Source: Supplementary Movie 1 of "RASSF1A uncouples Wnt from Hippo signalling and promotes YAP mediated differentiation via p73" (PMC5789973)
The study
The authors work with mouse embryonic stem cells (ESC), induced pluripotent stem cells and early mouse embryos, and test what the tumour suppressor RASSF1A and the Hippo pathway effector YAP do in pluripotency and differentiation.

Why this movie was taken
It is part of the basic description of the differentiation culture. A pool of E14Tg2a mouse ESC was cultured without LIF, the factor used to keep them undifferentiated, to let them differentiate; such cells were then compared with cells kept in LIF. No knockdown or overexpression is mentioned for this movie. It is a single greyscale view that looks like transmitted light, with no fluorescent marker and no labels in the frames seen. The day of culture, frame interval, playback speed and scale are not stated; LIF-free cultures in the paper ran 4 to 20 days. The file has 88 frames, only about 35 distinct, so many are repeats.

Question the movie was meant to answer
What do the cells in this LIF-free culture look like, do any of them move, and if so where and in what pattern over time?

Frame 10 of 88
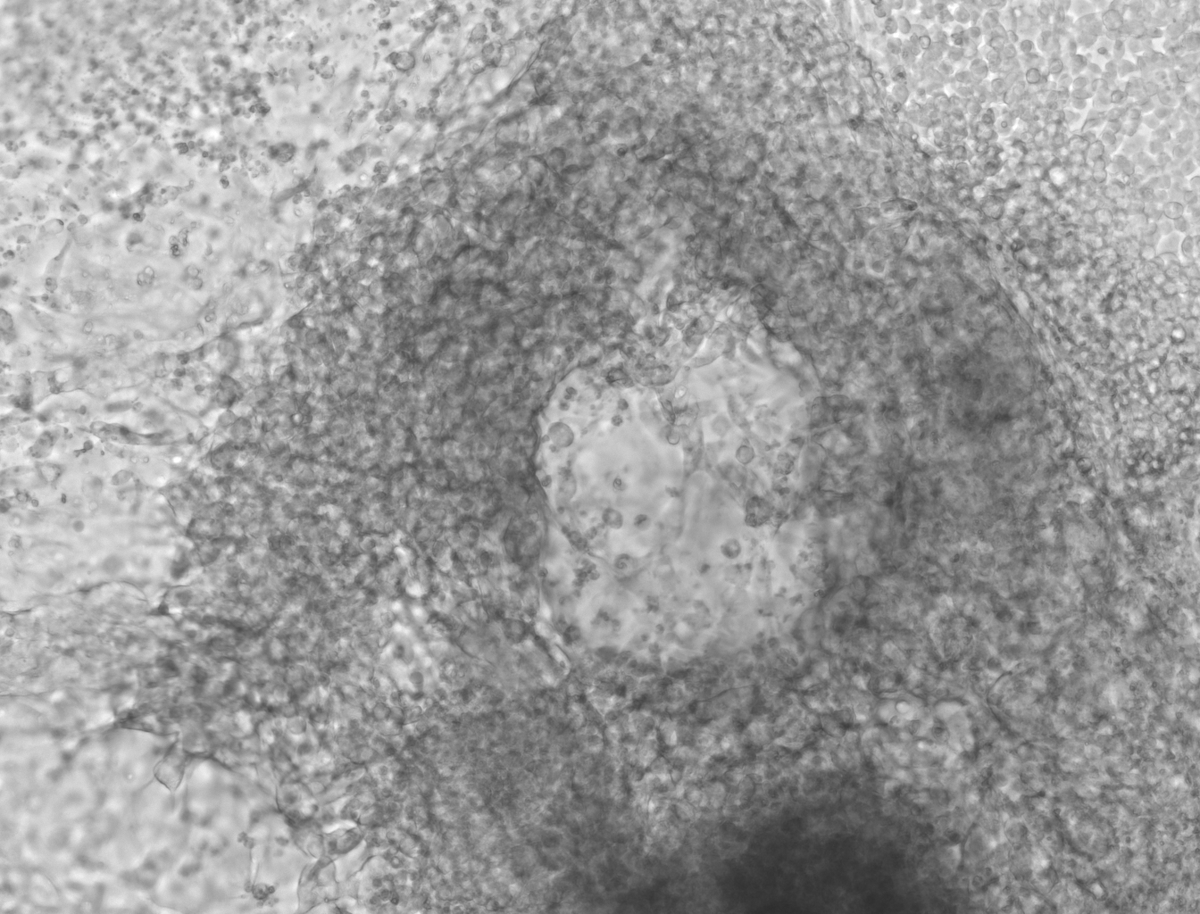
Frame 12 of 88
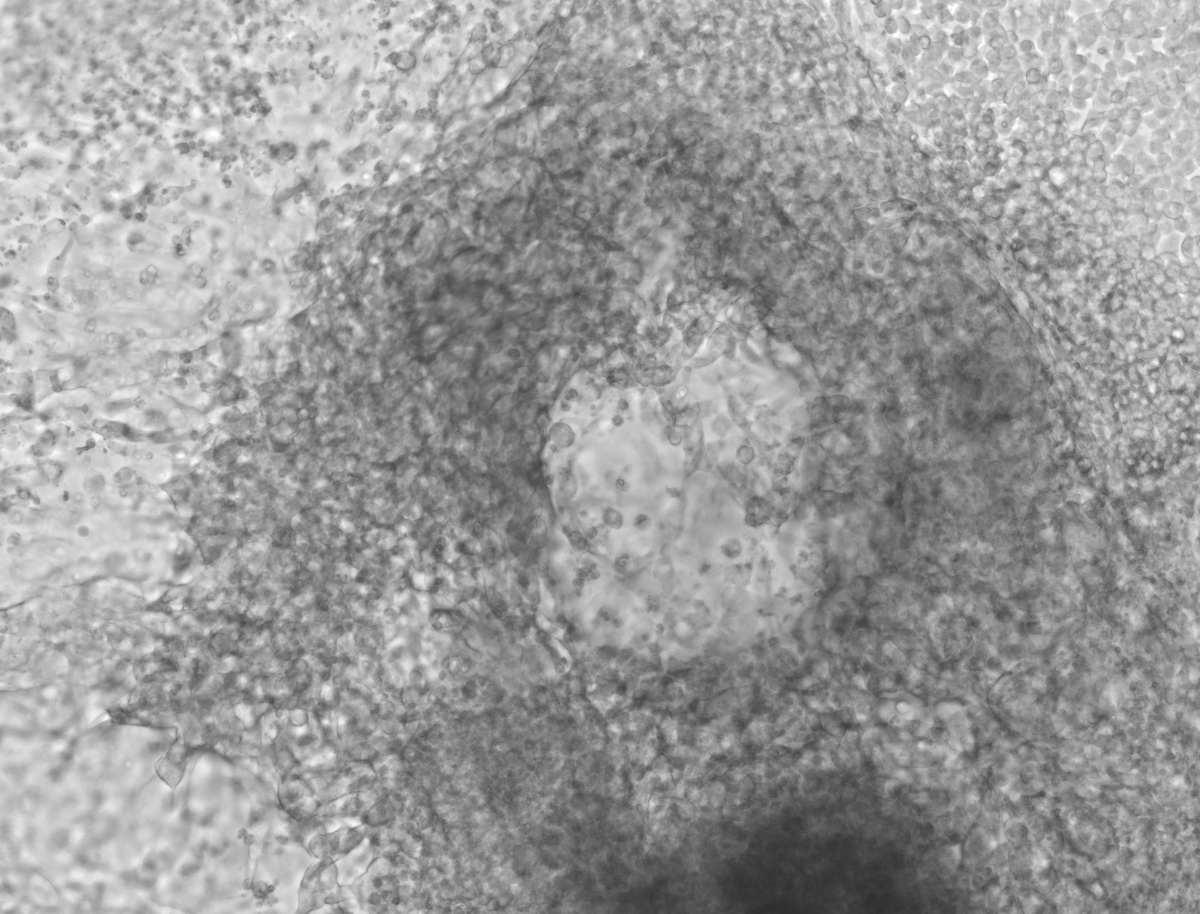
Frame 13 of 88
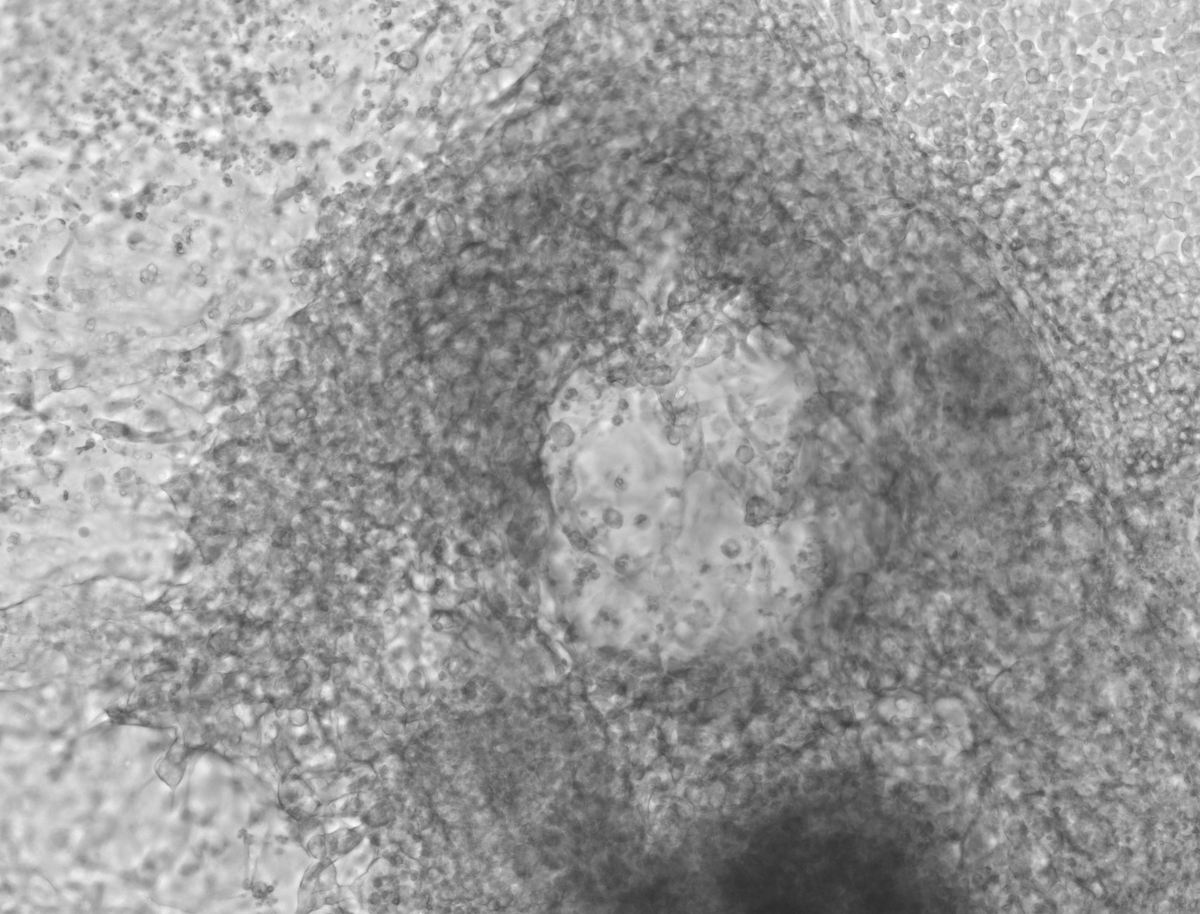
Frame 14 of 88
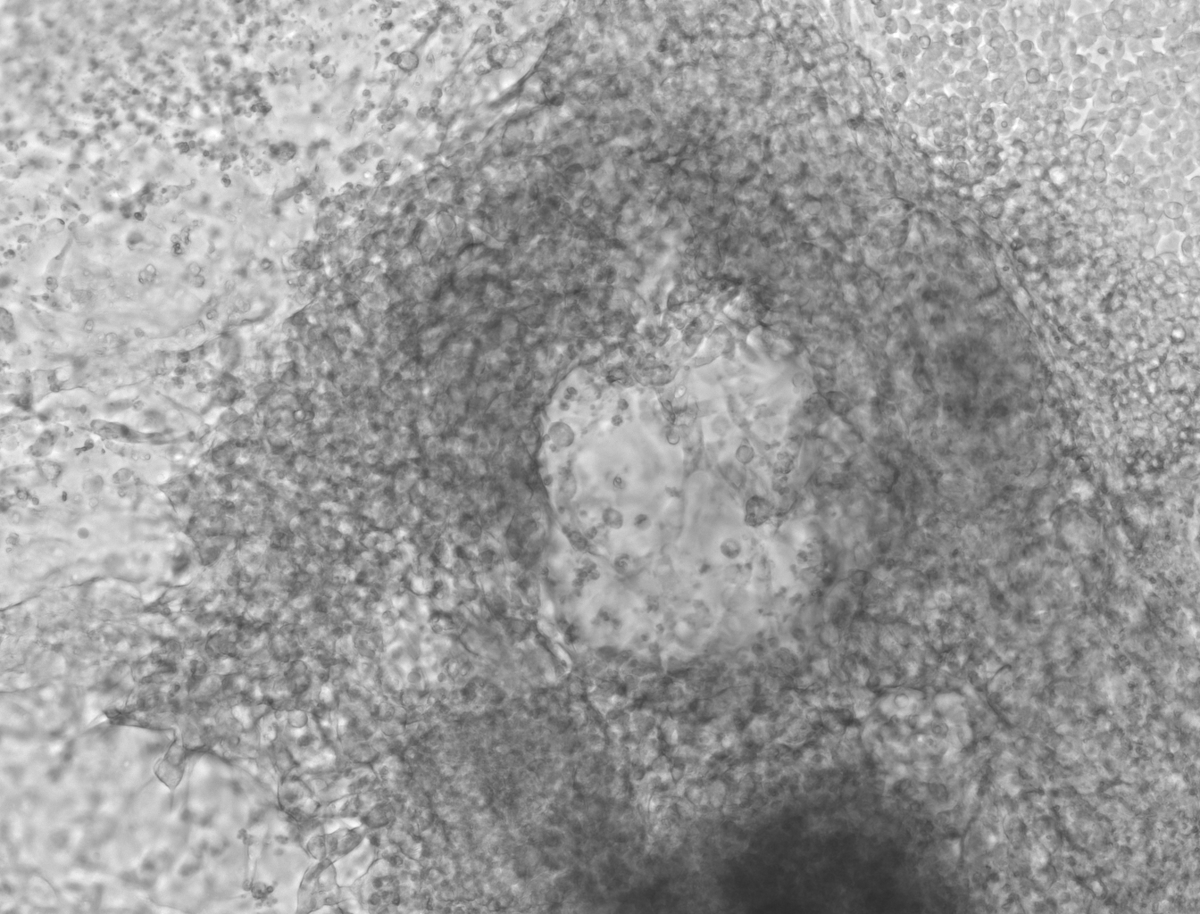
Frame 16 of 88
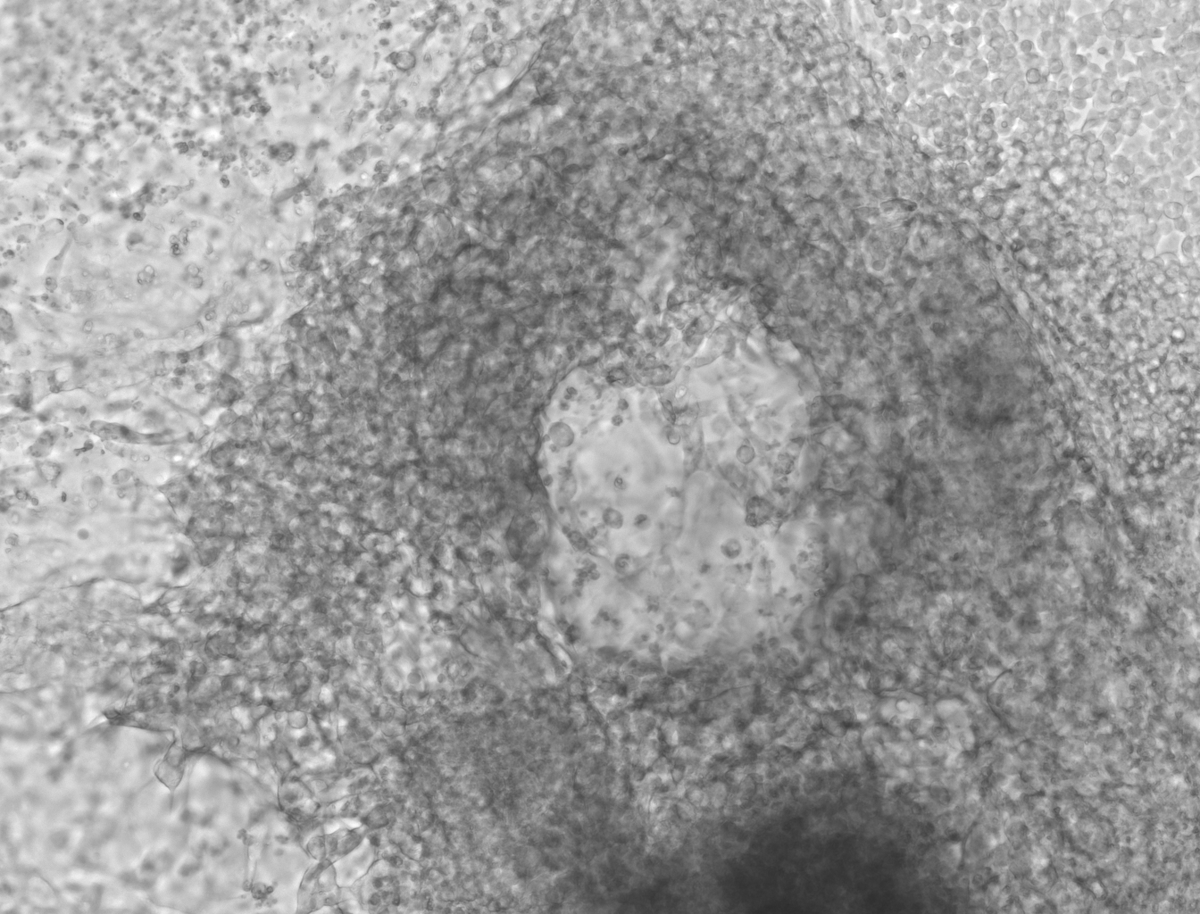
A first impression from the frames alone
The wave takes roughly a third of the beat cycle to cross the visible ring, and the first region relaxes before the last one peaks. Seen: onset in the lower stromal-side flank at 10, 19 and 28-29 is followed by main hauling of the far flank at 13, 22-23 and 32, about three to four frames in a cycle of nine to ten. The pointed cell has sprung outward (12, 21, 31) before the far flank reaches its peak (14, 23, 33). The ratio does not depend on the unknown frame interval. Established: conduction in immature cardiac tissue is slow compared with mature working myocardium. Inference: weak coupling or tortuous paths make the contracted zone shorter than the ring path, giving a peristalsis-like wave rather than a synchronous squeeze. That geometry would also make re-entry more feasible.

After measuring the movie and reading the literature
Slow beating wave, with one patch out of step
In one patch of beating heart-like tissue grown from mouse stem cells, every fully filmed beat (8 of 8) crossed the visible arch in a bit over a third of the beat cycle, while one small area at the far edge drifted from last in the early beats to ahead of its neighbour in the final beat.

No voltage or calcium signal, frame interval or scale exists for this movie, so what follows is mechanical timing; its causes are untested. It is one tissue, eight complete beats.

The culture is a beating patch of mouse ESC-derived cardiac tissue around a clear hole. The reader saw each beat pass round it in about a third of a cycle, the start relaxing before the far side peaks. That is correct. I measured local shortening rather than displacement, to separate contracting tissue from tissue being pulled. Shortening begins at the lower left and reaches the left arch, top and right shoulder in turn, crossing in 36-38% of the 9.9-frame cycle. The lower left is half relaxed before the shoulder peaks, and before it even starts, in 8 of 8 beats. Each site shortens for about two frames, so the contracted zone spans roughly half the path. A synthetic synchronous beat produced no delay in these regions.

Two corrections. First, the striking motion of the right flank is mostly passive: it is hauled up and stretched as the top and shoulder shorten, in time with the shoulder in 8 of 8 beats.

Second, the far edge does not simply end the wave. One outer patch trails the shoulder in beats 1-3 and leads it in beat 8, in 16 of 16 analysis settings and 31 of 31 overlapping sub-boxes. Its mean period is 9.57 frames against 9.92-9.94. In beat 8 it shortens while the shoulder does not. Against this: beat 7 is close to a tie, block matching gives a smaller drift, strains are only 1-3%, and the firm lead is one beat of eight. A loosely coupled second focus is my reading; recoil or a changing path from the same source remain possible.

In beat 6 alone, top and shoulder came early relative to the left side. Divergence argues against a dropped frame, but another strain measure halves the evidence, so I make little of it.

Slow conduction in immature tissue best fits the main wave; weak coupling and tortuous paths are untested. Re-entry is not supported: every complete beat restarts at the lower left after quiet, and the lower rim barely shortens.

The paper shows only beating and a still. Slow conduction in mouse ESC cardiomyocytes is published (PMC4585316), as are propagating calcium waves in mouse embryoid bodies and multiple embryonic foci (PMC5059139). What is left is a well-measured case of a known kind. Timestamped calcium imaging over a wider field would decide the edge patch.

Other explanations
1. Slow mechanical drag makes the delay: as the whole explanation about 7%, since shortening itself travels. It does explain most right-flank motion (8 of 8 beats).
2. Near-simultaneous excitation with regional excitation-contraction delays: about 10%. PMC7511828 (read) shows mechanical order can differ from electrical order. Against: a monotonic front at near-constant speed. Cannot be excluded without voltage imaging.
3. Dropped or irregular frames: under 5% for F's drift (F and E are compared within a few frames of each other); about 30% as a contributor to the beat-6 jump, raised because A-C shortened too under minimum principal strain.
4. Stroboscopic aliasing: about 2%; needs a frame interval of about one beat or longer.
5. F is passive recoil, out-of-plane motion or strain from a neighbour outside the field: about 30%. Against: in beat 8 it shortens before the shoulder does. For: strains of only 1-3%, F is close to the frame edge.
6. F is driven by the same source through a changing conduction path (variable delay or block), not its own pacemaker: about 20%, overlapping with 5 and not separable in eight beats.
7. Several off-field sources, so that part of the arch wave is a phase lag: about 25%, compatible with slow conduction on the left arch.

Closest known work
Nearest for the wave: PMC4585316 (passages read). Pure murine ESC-derived cardiomyocyte strands conduct at 5.5 +/- 1.5 cm/s against 34.9 +/- 2.9 in primary ventricular cells; coupling and excitability limit speed. Same: slow conduction in mouse ESC cardiomyocytes. Differs: electrical, paced, patterned. My movie cannot give cm/s.
Nearest for the tissue and several foci: PMC5059139 (passages read). Propagating Ca2+ waves in mouse ESC embryoid bodies; discrete beating foci in the embryonic crescent, generally at equal rates. Differs: F drifts instead of keeping an equal rate.
PMC7511828 (passages read): human iPSC sheets; contraction from multiple sites, order not always electrical, possible passive stretch.
PMC7070090 (abstract a check, passages) and PMC7031392 (abstract only): re-entrant waves in engineered human rings; true circulation, not seen here.
PMC7403774 (passages read): embryonic mouse heart pumping; analogy only.
PMC8178324 (abstract only): synchronisation of beating intervals in cardiomyocyte clusters.
Left as new: only the measured case, i.e. the fraction of cycle, the passive far flank and one drifting edge patch in this LIF-free culture.

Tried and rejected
Repeated frames and brightness change: none. First flow run timed out, rerun in halves. Block matching: version error, repeated; a lower-left pair and one F pair were unusable. Dropped frame as sole cause of beat 6: unlikely from divergence but only partly excluded after the second strain measure. Transit against preceding interval, r=-0.72 on 7 points, driven by beat 6: not claimed. Method-made delay: excluded for A, C, D, E, not for F. F drift as a smoothing or threshold effect: rejected for the sign change between beats 1-3 and beat 8 (16 of 16 settings), but its size varies from -0.47 to -1.23 frames in beat 8. Speed in mm/s: not attempted.

